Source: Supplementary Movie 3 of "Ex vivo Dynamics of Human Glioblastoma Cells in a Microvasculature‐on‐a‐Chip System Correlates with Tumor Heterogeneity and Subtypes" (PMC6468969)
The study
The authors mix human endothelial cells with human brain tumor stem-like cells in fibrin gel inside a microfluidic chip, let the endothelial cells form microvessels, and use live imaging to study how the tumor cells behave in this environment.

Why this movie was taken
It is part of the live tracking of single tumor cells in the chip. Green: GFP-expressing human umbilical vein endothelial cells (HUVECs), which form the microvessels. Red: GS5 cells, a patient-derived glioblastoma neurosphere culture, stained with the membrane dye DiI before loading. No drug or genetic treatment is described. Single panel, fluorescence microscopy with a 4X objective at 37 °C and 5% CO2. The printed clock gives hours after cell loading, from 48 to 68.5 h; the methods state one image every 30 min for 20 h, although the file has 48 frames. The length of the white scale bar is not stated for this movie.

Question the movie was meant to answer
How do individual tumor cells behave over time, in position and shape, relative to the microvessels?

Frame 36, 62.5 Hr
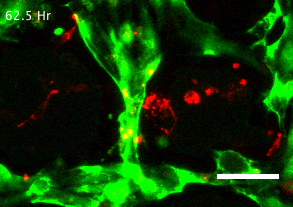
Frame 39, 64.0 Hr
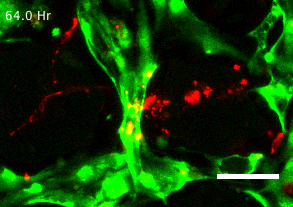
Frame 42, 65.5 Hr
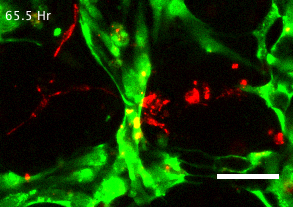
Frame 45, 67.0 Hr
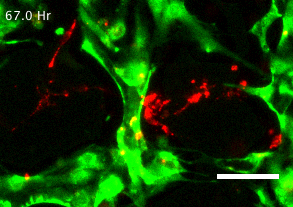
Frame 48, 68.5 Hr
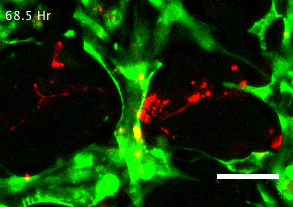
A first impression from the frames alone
A retracting GS5 tail appears to leave a new DiI punctum just beyond the old DiI patch. At 66.0 h the elongated GS5 body has a tail that reaches past the old static DiI patch. As the tail thins and withdraws (67.0-68.5 h), a separate DiI dot stays in gel beyond the patch, where the 65.5 h frame shows none, and it holds its place to the end. The notes rejected the old patch as a trail because it was there at 48 h, but this later dot does fit membrane left by a pulling tail. Retraction-fibre fragments and migrasomes are known from other migrating cells; calling it one here is a guess.

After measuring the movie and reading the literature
Retracting tumor cell may leave its tip behind
In one clear event, a glioblastoma cell pushes a thin arm into the gel beside a small blood vessel, pulls back over about two hours, and seems to leave the dye-filled tip behind as a small dot.

What cannot be tested comes first. The movie has one focal plane, 30-minute spacing, 4X optics and a lipid dye, and it ends 2.5 h after the dot appears. The paper's other movies do not follow tumor cells. The claim rests on one clean event.

The event. A DiI-stained glioblastoma cell beside the vessel neck sends a process into the gel. At 66.0 h its tip lies beyond an old, static DiI patch; at 66.5 h the tip is a saturated bulb; by 67.0 h the bulb is separate; by 68.5 h the cell is back at the vessel edge and the dot remains. The spot read 18-56 of 255 before and stands 133-237 above background afterwards. A fainter, older speck lies close by and seems still there, so the bright dot is additional. A search that recovers this dot found no bright isolated dot appearing elsewhere without a tumor cell at hand, judged by eye.

Is it detached? Probably. Minima between patch and dot reach background in frames 46-48, yet averaged signal on that line is slightly raised in two of the three frames. A thread too thin for this lens remains possible.

Was it stuck to the gel? The separated dot moves 3.2 pixels away from the cell over 1.5 h, returning to where the tip first lay. All eight references move less, but four move 1.0-1.6 pixels, so gel relaxation is an inference, helped by the old patch shifting the same way. "Tail" is also insecure: the process had just been extended, so this looks like a withdrawn probe.

Does it repeat? Of six withdrawals picked by eye, one left a lasting separate dot and five did not. One more, larger bead appears at 61-61.5 h in the right-hand gel, brightens and stays, but it lies close to two cells and is only probable. Shedding is therefore occasional at most.

What it means. Material left by retracting processes is well known, including in glioblastoma lines labelled with lipid dye and as tip-derived migrasomes in many cells. The source paper reports position, shape and motility; I found nothing on left-behind material, and its panels of this field stop at 63 h. What remains new is the setting, patient-derived cells in fibrin beside an engineered vessel. Migrasome, torn fibre and cell fragment cannot be told apart, and no function is shown.

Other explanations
1. Dot still joined by a fibre too thin or dim to see (about 14%). For: weak on-axis excess in frames 46 and 48, 4X optics, quantised video. Against: profile minima reach background, and the dot moves away from the withdrawing cell.
2. Older debris picked up, coated or moved by the process (about 8%). For: a faint speck lies 2-3 px away. Against: a faint pixel group remains below the new dot, which is several times brighter.
3. Debris drifting in or coming into focus (about 2%). For: one weak untouched spot appears at frame 46, peak 75. Against: timing, place, and no bright isolated appearance elsewhere.
4. Display or decode artefact (about 1%): six consecutive differing frames show it.
Recoil as gel relaxation also has a rival: local focus or gel drift, since four of eight references move 1.0-1.6 px.
Within the main explanation, migrasome, retraction-fibre fragment, torn cell fragment and bleb cannot be told apart.

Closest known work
Nearest: PMC10826056 (opened in passages): glioblastoma lines U87MG and LN229 make retraction fibres and migrasomes, seen live with CD9 and DiI/DiO. Same: glioblastoma, lipid dye, material on retraction fibres. Differs: established lines, markers and higher magnification; no microvessel or fibrin chip in the passages read. What is left as new is only the setting: a patient-derived neurosphere culture in fibrin beside an engineered microvessel, one event, no marker.
PMC11473597 (opened in passages): review; migrasomes form at tips or junctions of retraction fibres and are left behind, in vitro and in vivo.
PMC8448080 (opened in passages): review of vesicles from protrusion tips and retraction fibres; cites glioma microplasts (Yount 2007, not opened).
PMC9091308 (opened in passages): breast cancer cells leave trails of CD9-positive protrusions and vesicles, with suggestive 3D data.
PMC12916726 (opened for retraction and vesicle words): patient-derived glioblastoma microtubes protrude and retract; no shedding in the passage found.
PMC6414652 (abstract only): matrix stretch and recoil after adhesion failure; there the recoil drives cell migration.

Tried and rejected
Withdrawals that left no lasting separate new dot (5 of 6): frames 29-30 at the same site (tip ended on the old patch, so weakly informative), the curved fibre of frames 35-37, the large right cell's process of frames 38-41, the small right-hand process of frames 42-43, and the upper-left tail of frames 39-42, where the lasting dot is older. Old patch: integrated signal wanders between 2,062 and 5,590 with no clean step, so no deposition on it can be claimed. Two first automatic searches missed the known dot, so their counts are not used; the third recovers it, with hits assigned by eye. Candidate at (219,97) rejected as part of a granular, changing cell. Template registration fails in frames 29 and 42-45, where cells cover the patch. My earlier statement that fixed references barely move was too favourable: four of eight move 1.0-1.6 px.

